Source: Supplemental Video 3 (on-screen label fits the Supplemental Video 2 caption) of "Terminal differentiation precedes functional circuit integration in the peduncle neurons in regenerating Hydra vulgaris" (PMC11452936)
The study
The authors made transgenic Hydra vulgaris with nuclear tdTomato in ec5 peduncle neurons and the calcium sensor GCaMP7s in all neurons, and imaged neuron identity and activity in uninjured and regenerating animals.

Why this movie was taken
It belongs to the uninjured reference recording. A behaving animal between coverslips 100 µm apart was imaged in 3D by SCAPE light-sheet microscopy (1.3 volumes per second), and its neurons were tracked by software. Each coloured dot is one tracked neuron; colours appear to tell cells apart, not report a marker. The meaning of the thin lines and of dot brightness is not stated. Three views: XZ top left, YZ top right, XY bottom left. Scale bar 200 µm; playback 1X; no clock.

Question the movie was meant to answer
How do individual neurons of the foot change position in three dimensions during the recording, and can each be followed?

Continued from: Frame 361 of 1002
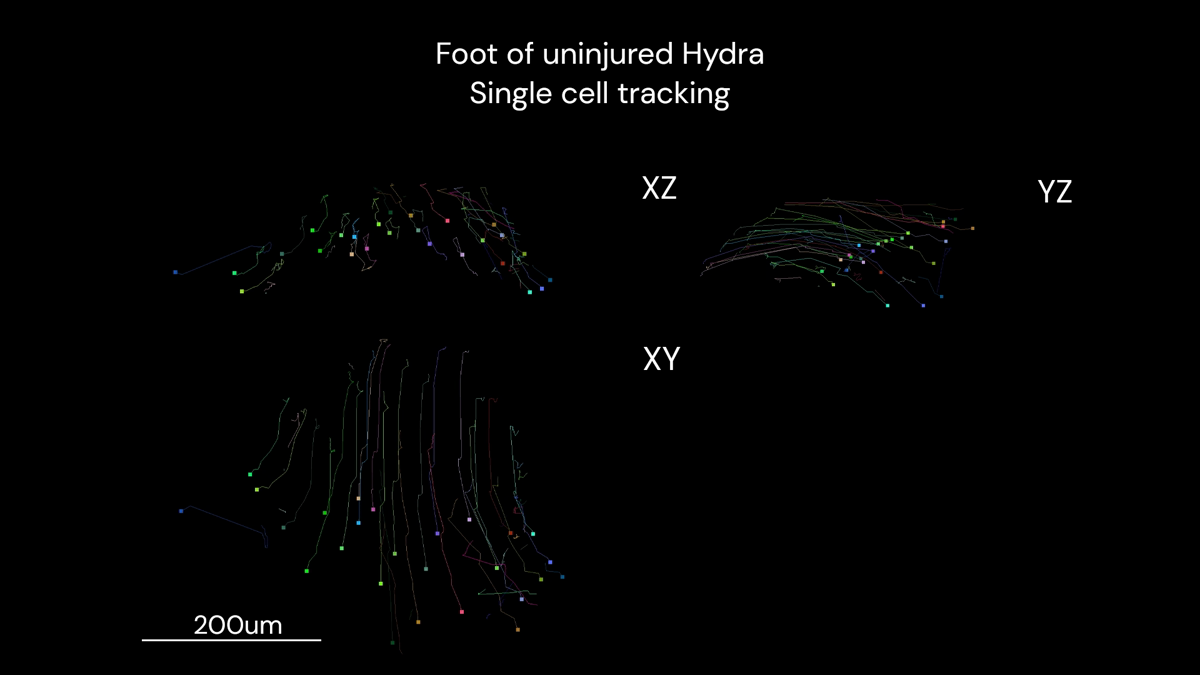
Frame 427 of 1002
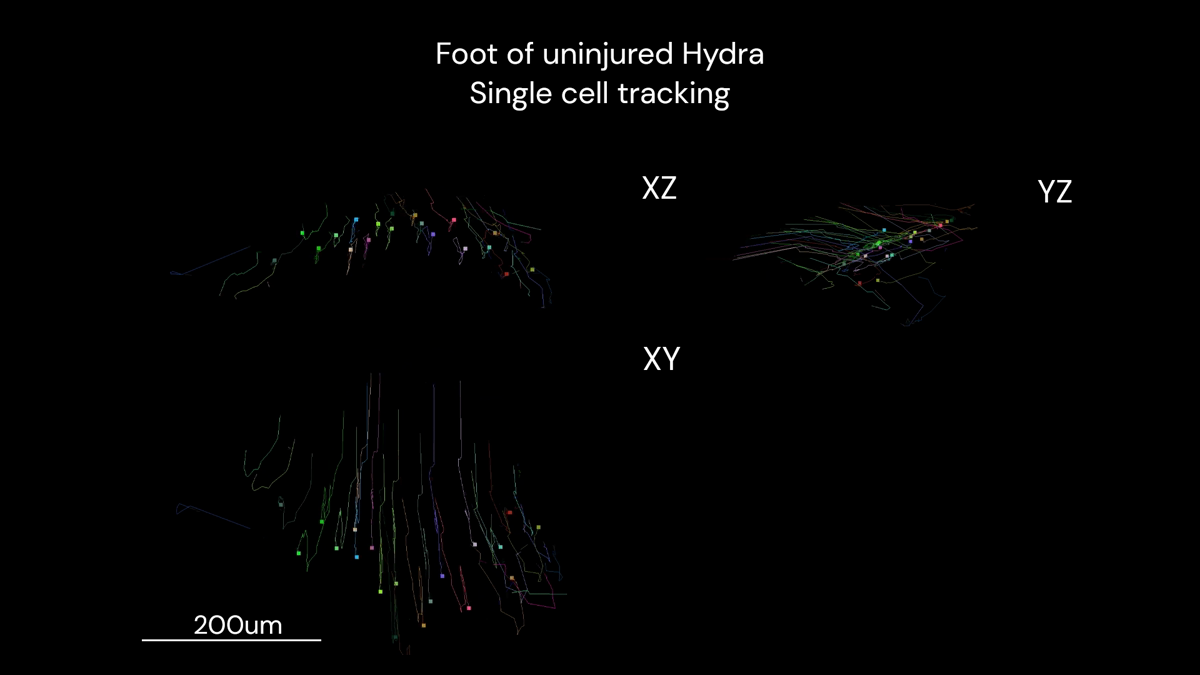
The foot wall recoils partly, then is drawn rearward again, more gently than in the earlier contraction. By about frame 383, front central neurons have moved forward some 20–35 µm in XY and rear ones about 40–60 µm, undoing much of the stretch seen at frame 361: one front–rear pair closes from roughly 135 to 105 µm by the end. Longitudinal muscle easing while the mesoglea springs back probably does this, because GCaMP7s in these neurons dips by frames 377–383 in the fluorescence movie of the same recording.

Most central neurons then return 40–85 µm, fastest around frames 394–405 and slowing by 427, with the front cells finishing 35–45 µm behind their starting points. Renewed, weaker contraction-burst firing is the likely cause: GCaMP7s climbs again to about 60% of its earlier peak around frames 403–415 and falls as the movement slows. Two deeper neurons on the denser flank, however, stay 25–55 µm forward and sink by about 12–18 µm, while a front central cell rises. One part of the wall thus slides past another, so rolling or bending accompanies the pull.

Central neurons mostly stay followed, but several marginal tracks end, including the suspected mistaken link.

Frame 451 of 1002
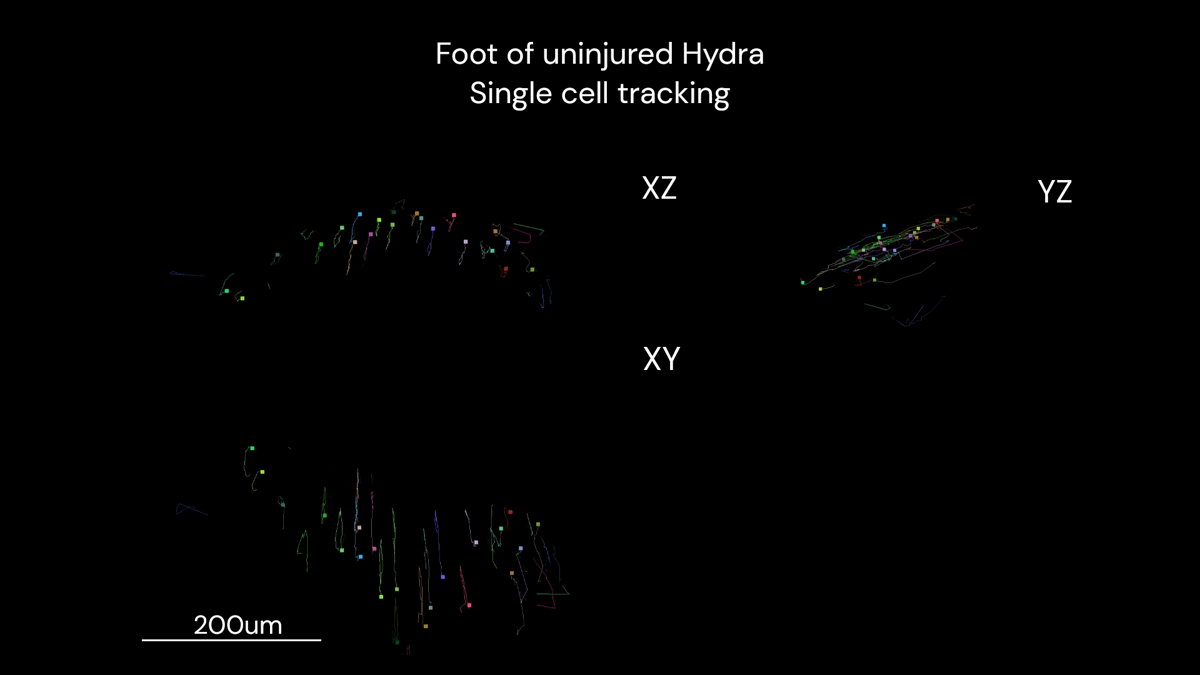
The foot wall comes almost to rest in its rearward position, without the partial recoil that followed frame 361. Most central neurons shift less than about 7 µm in XY: front cells nearly hold, while several behind them creep 5–7 µm farther rearward, mostly by frame 439. Most central cells also rise some 4–8 µm in depth, and sparse-flank cells edge inward. Steady longitudinal tone probably holds the wall there: in the fluorescence movie of the same recording, GCaMP7s in these neurons rises slightly once more near frame 433, during the rearward creep, and stays about three times baseline until about 449 before beginning to fade. The sensor itself decays slowly, so this need not mean continuous firing. The long contraction paths disappear because the displayed history expires, not because the neurons moved back.

One dense-flank neuron moves about 20 µm forward while nearby cells barely move, so local deformation or a tracking error is possible.

Two sparse-flank neurons are redetected on their old paths by frames 431 and 439, then drop out intermittently, while a neighbouring track is lost. Some marginal gaps are therefore detection failures, not cells leaving the volume.

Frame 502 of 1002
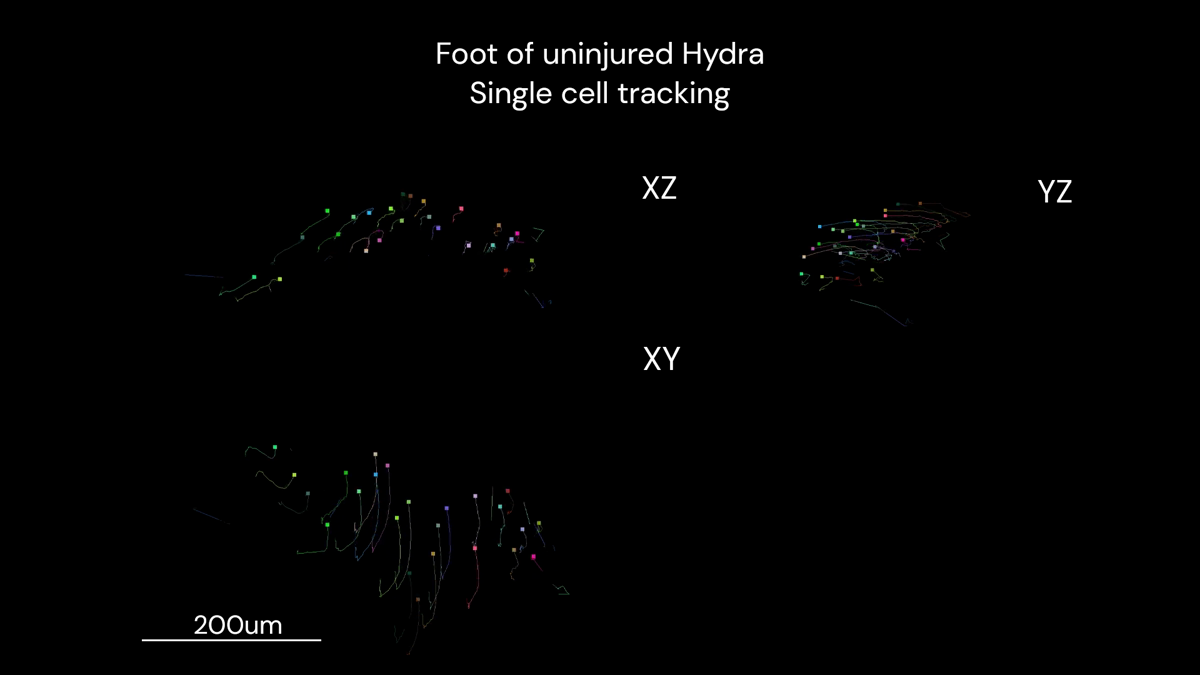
The foot wall leaves its rearward rest and swings forward, so the hold at frame 451 was temporary. Sparse-flank neurons move inward first, mostly by frame 468. Central neurons drift slightly sideways, then run forward fastest around frames 477–493, most covering about 65–95 µm in XY. The swing follows the end of firing: GCaMP7s in these neurons fades to baseline by about frames 469–475 in the fluorescence movie of the same recording.

Front–rear spacing in the centre changes little, so this patch is carried forward rather than stretched. Relaxing longitudinal muscle or mesoglea recoil beyond the view probably pushes it. Dense-flank cells advance only 0–25 µm, however, so the crown of the curved wall slides past its sides, which suggests bending. The sparse flank moves 25–35 µm inward and rises 15–20 µm along the arch, fitting narrowing or a roll on that side. Most central cells change depth little, unlike earlier slides along the slanted wall.

Central tracks mostly persist. The sparse-flank pair drops out and returns along the same paths, supporting detection failure.

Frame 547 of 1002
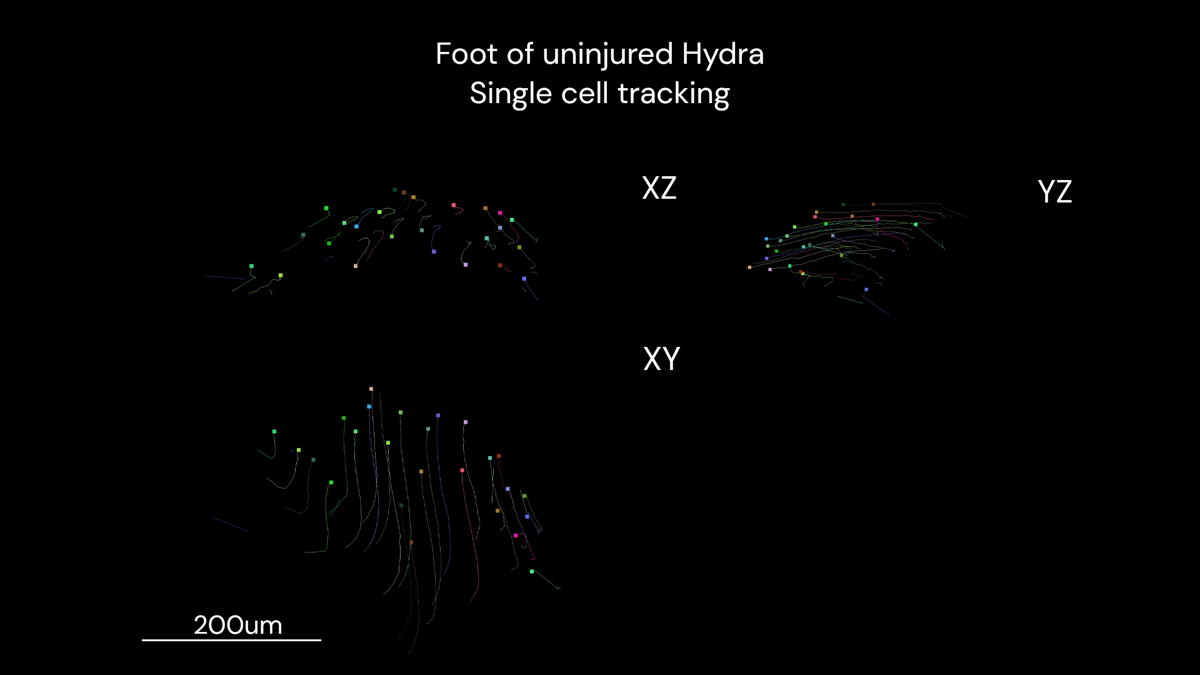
The foot wall keeps swinging forward, fastest to about frame 517 and then slowing without stopping, and now it also seems to lengthen and narrow. Front central neurons advance roughly 75–105 µm in XY but rear ones about 65–75 µm, so one front–rear pair separates from about 110 to 145 µm, unlike the even carriage before frame 502. Dense-flank neurons, which lagged earlier, now move 30–55 µm forward as well as inward, while some sparse-flank cells edge inward from the other side.

Relaxing longitudinal muscle with circular squeezing or mesoglea recoil could produce this. But front cells also sink some 15–25 µm, rear crown cells rise slightly and an outer dense-flank neuron climbs about 20 µm, so the wall is also sliding or rolling around its curve, and that could account for part of the apparent stretch.

One front neuron is lost by 517 and redetected by 532, when its neighbour's track is missing. Their separate positions suggest intermittent detection rather than an identity swap.

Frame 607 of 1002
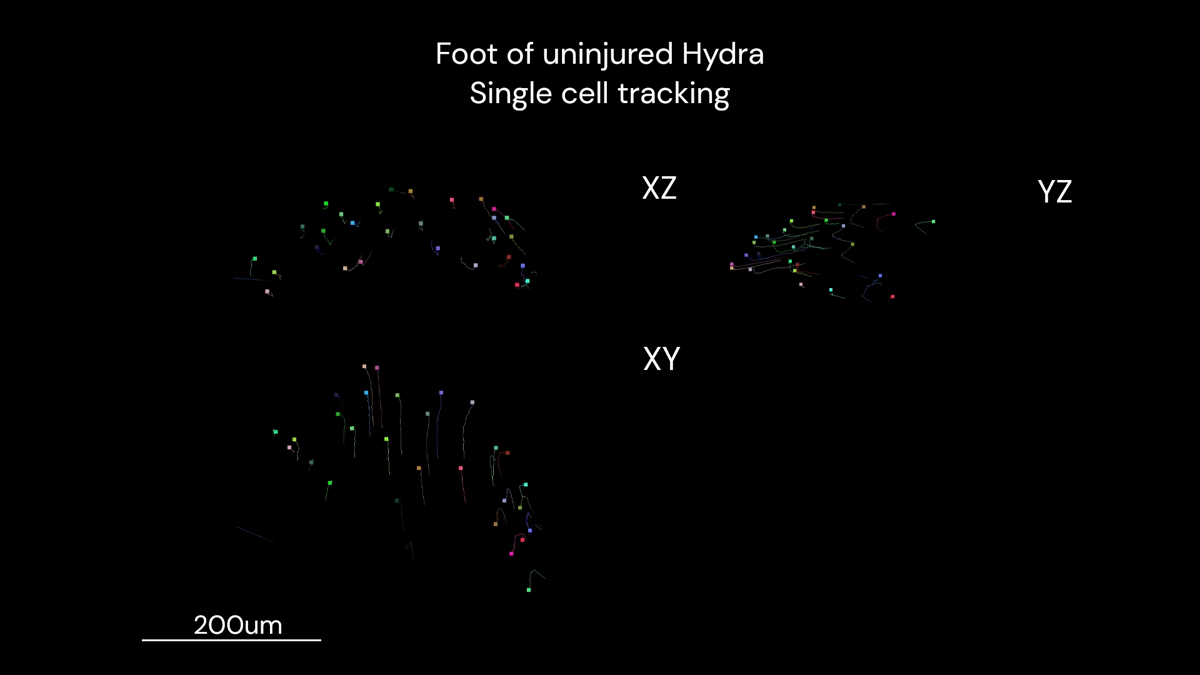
The foot wall settles out of its forward swing but keeps stretching, with its two ends now moving apart around a nearly still middle. Front neurons advance 17–26 µm in XY, mostly by frame 577, while mid-crown cells move only about 2–5 µm and rear dense-flank cells creep 12–20 µm backward. The span from the leading neuron to the rearmost flank cell grows from about 200 to 250 µm.

Opposing movement makes real elongation likelier than carriage alone, probably with longitudinal muscle still relaxing. Simple circular squeezing does not explain all of it: front cells fan apart by about 15 µm, and only the rear dense flank moves inward, several of its cells rising 10–13 µm. Fluid pushed forward inside the tube could widen the front, though rolling remains possible.

The missing front neighbour returns at the end of its old path by 577, confirming intermittent detection. Another front neuron drops out at 587 and returns by 597.

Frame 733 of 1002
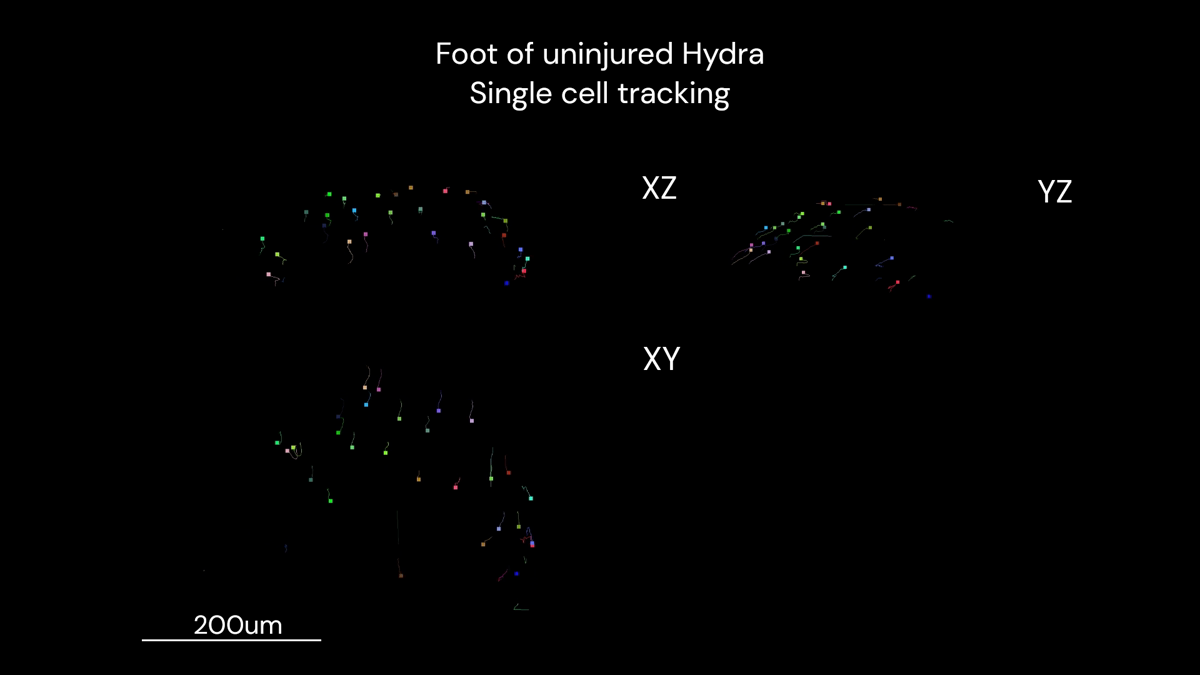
The foot wall reverses its forward swing and slides gently rearward, while keeping most of its stretched length. Front neurons first drift about 5 µm sideways and hold to about frame 649. Most neurons then step back, fastest around frames 670–691, and nearly settle by 712. Central cells end 12–27 µm rearward in XY and dense-flank cells roughly 15–33 µm. Spacing between a leading neuron and a dense-flank neuron stays near 175 µm, so this is mainly carriage, not recoil of this patch. Longitudinal tone farther along the body, or mesoglea recoil there, could pull it; GCaMP7s in these neurons stays close to baseline in the fluorescence movie, so it is not a contraction burst of the foot.

Front neurons rise 20–30 µm and both flanks about 20 µm, but crown cells only 5–10 µm. The front thus climbs the curved wall, and the arch flattens, perhaps because the coverslip limits its crown.

One rear crown neuron is lost by about frame 619, and another, lost after 547, is redetected by 629 some 55 µm behind it; these are two cells, not one that jumped. On the dense flank, two close neurons come to overlap in XY by about frame 703, but both are still tracked about 25 µm apart in depth, again showing the value of the third dimension.

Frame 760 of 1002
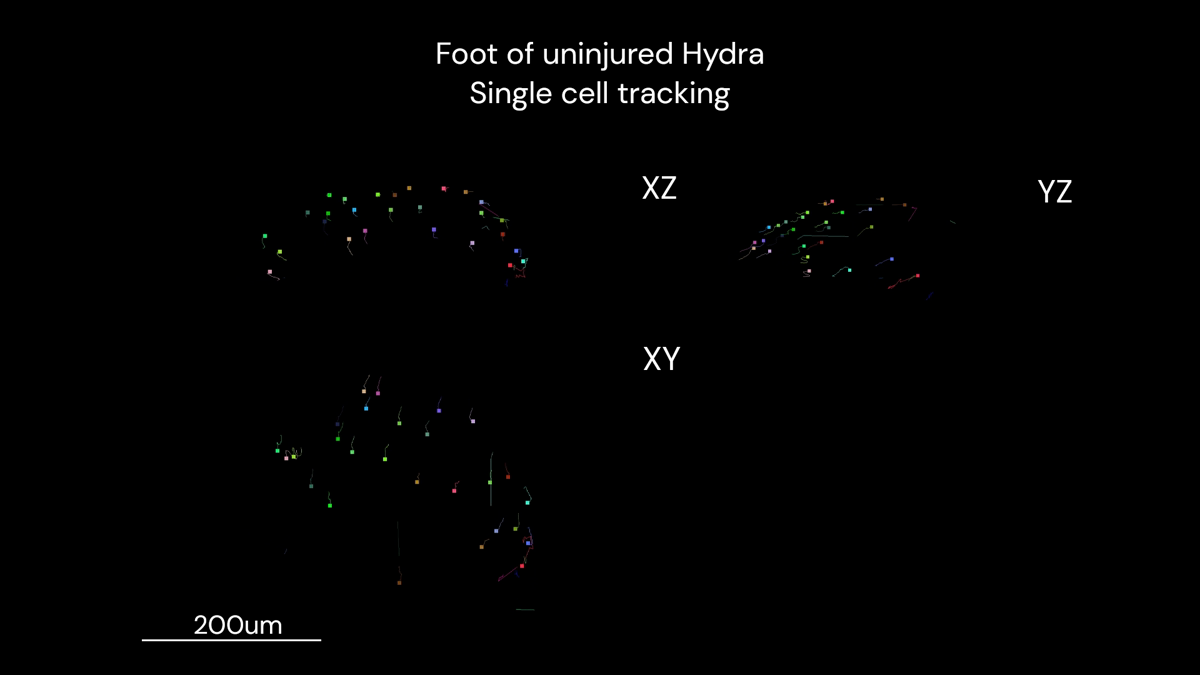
The foot wall is still not quite at rest. It creeps rearward and skews slightly, with no new contraction. Front crown neurons move only about 4–5 µm in XY, or less on the dense-flank side, and sparse-flank cells move 7–10 µm. A small further step comes by frame 760. Cells on both flanks edge inward by a few micrometres while front-to-rear spacing hardly changes, so this looks like the end of the slide with a weak bend or rotation. Residual longitudinal tone on one side or slow mesoglea relaxation could produce it, but the shifts are too small to tell.

On the dense flank, one track leaps about 25 µm between frames 755 and 760 while its neighbours barely move. A deeper neuron near its landing point is lost in the same interval. This is probably a linking error, although about 20 µm of depth separates the two positions. Another track's path extends straight behind its almost stationary cell, suggesting brief misassignments that a calcium trace would inherit.

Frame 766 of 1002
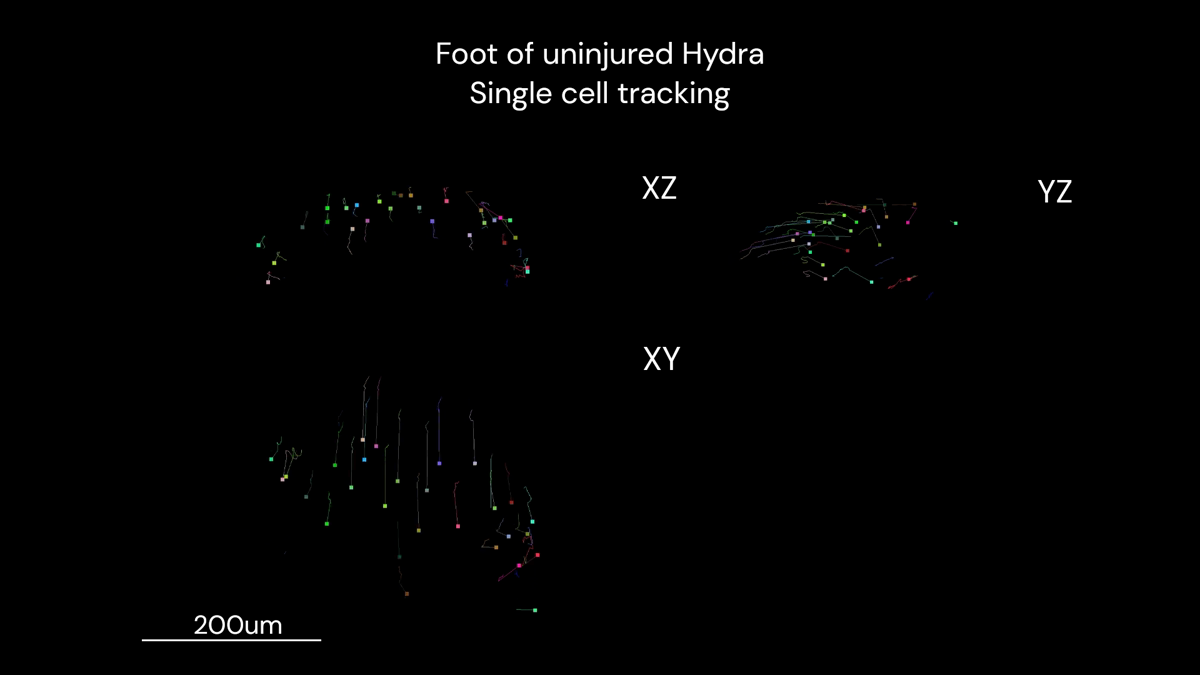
The foot contracts abruptly again, ending the slow settling. By frame 763, within a single imaged volume, most front central neurons have been pulled rearward about 40–65 µm in XY. The rearmost crown cell shifts only about 14 µm, so its spacing from a front neuron closes from roughly 210 to 170 µm. The flanks spread outward, by 5–8 µm on the sparse side and up to about 16 µm at the rear of the dense side. Shortening with widening fits a pulse of longitudinal muscle contraction on a fluid-filled tube, as at frame 340, but smaller. Contraction-burst firing drives it in all likelihood: the tracks show none, but in the fluorescence movie of the same recording GCaMP7s in almost all these ec5 neurons jumps about five- to sixfold in the same volume. Unlike at frame 335, front and mid-foot cells move by similar amounts in this first volume, so no spread from behind is visible.

Front cells also rise about 10 µm while several rear crown and flank cells sink 10–20 µm, so the wall also slides over its arch.

Central neurons keep their order and tracks. On the dense flank, one track ends as another jumps outward near its position, probably an identity swap. A far rear cell is redetected at the end of its old path.

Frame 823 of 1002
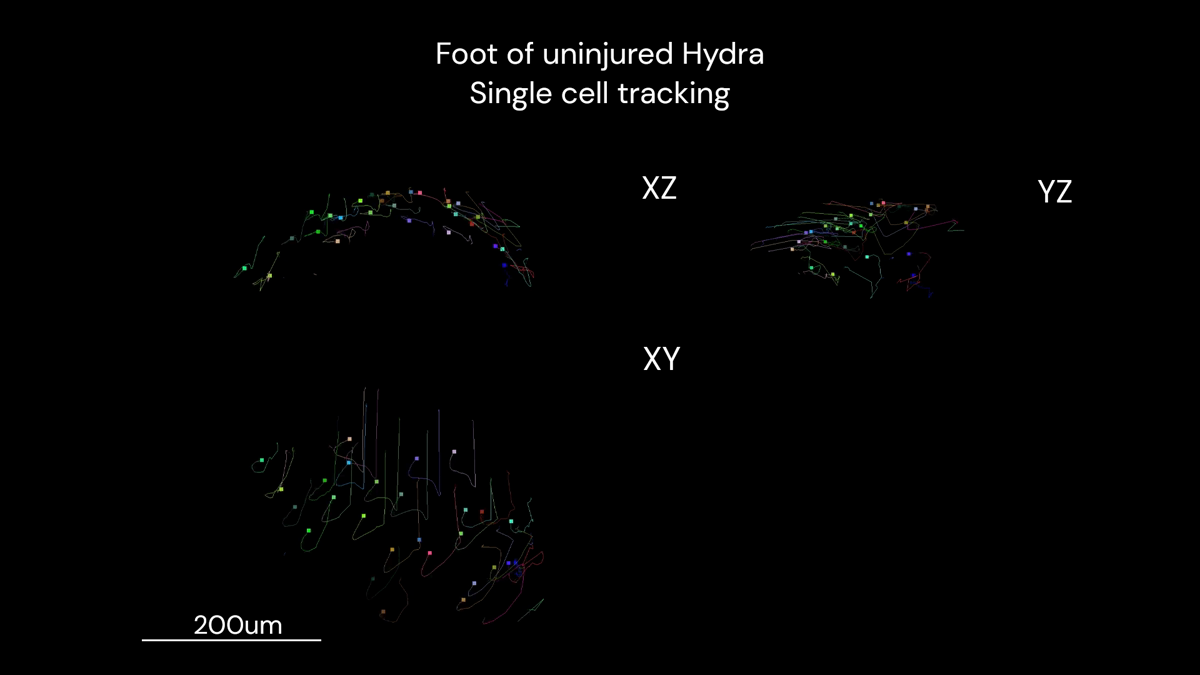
The foot wall takes another contraction step, then rolls about its long axis and begins to recoil. By about frame 767, front central neurons are pulled a further 25–37 µm rearward in XY. In the fluorescence movie of the same recording, GCaMP7s in these neurons is still near its peak at this step, then fades to baseline by about frame 800 without a second clear rise. By about frame 804 central neurons have swung 25–40 µm toward the sparse flank; front cells creep forward meanwhile, but rear crown cells are carried farther rearward. By 823 the front has regained most of this second pull, and the wall has begun to roll back by about 10–15 µm.

The roll is clearer here than before: dense-flank neurons climb and move inward, some by 30 µm or more, the crown shifts sideways at nearly constant depth, and sparse-flank cells sink and move outward. It grows as the calcium signal fades, so uneven relaxation of longitudinal muscle, probably faster on one side, could twist the tube, as could a pull from the body beyond the view. Many dense-flank cells also end 35–60 µm rearward, so the wall shears as front muscle or mesoglea relaxes.

Most central tracks survive, but a front neuron is lost by 823. A deep dense-flank neuron appears near an old path, probably redetected, and another track there appears to change identity.

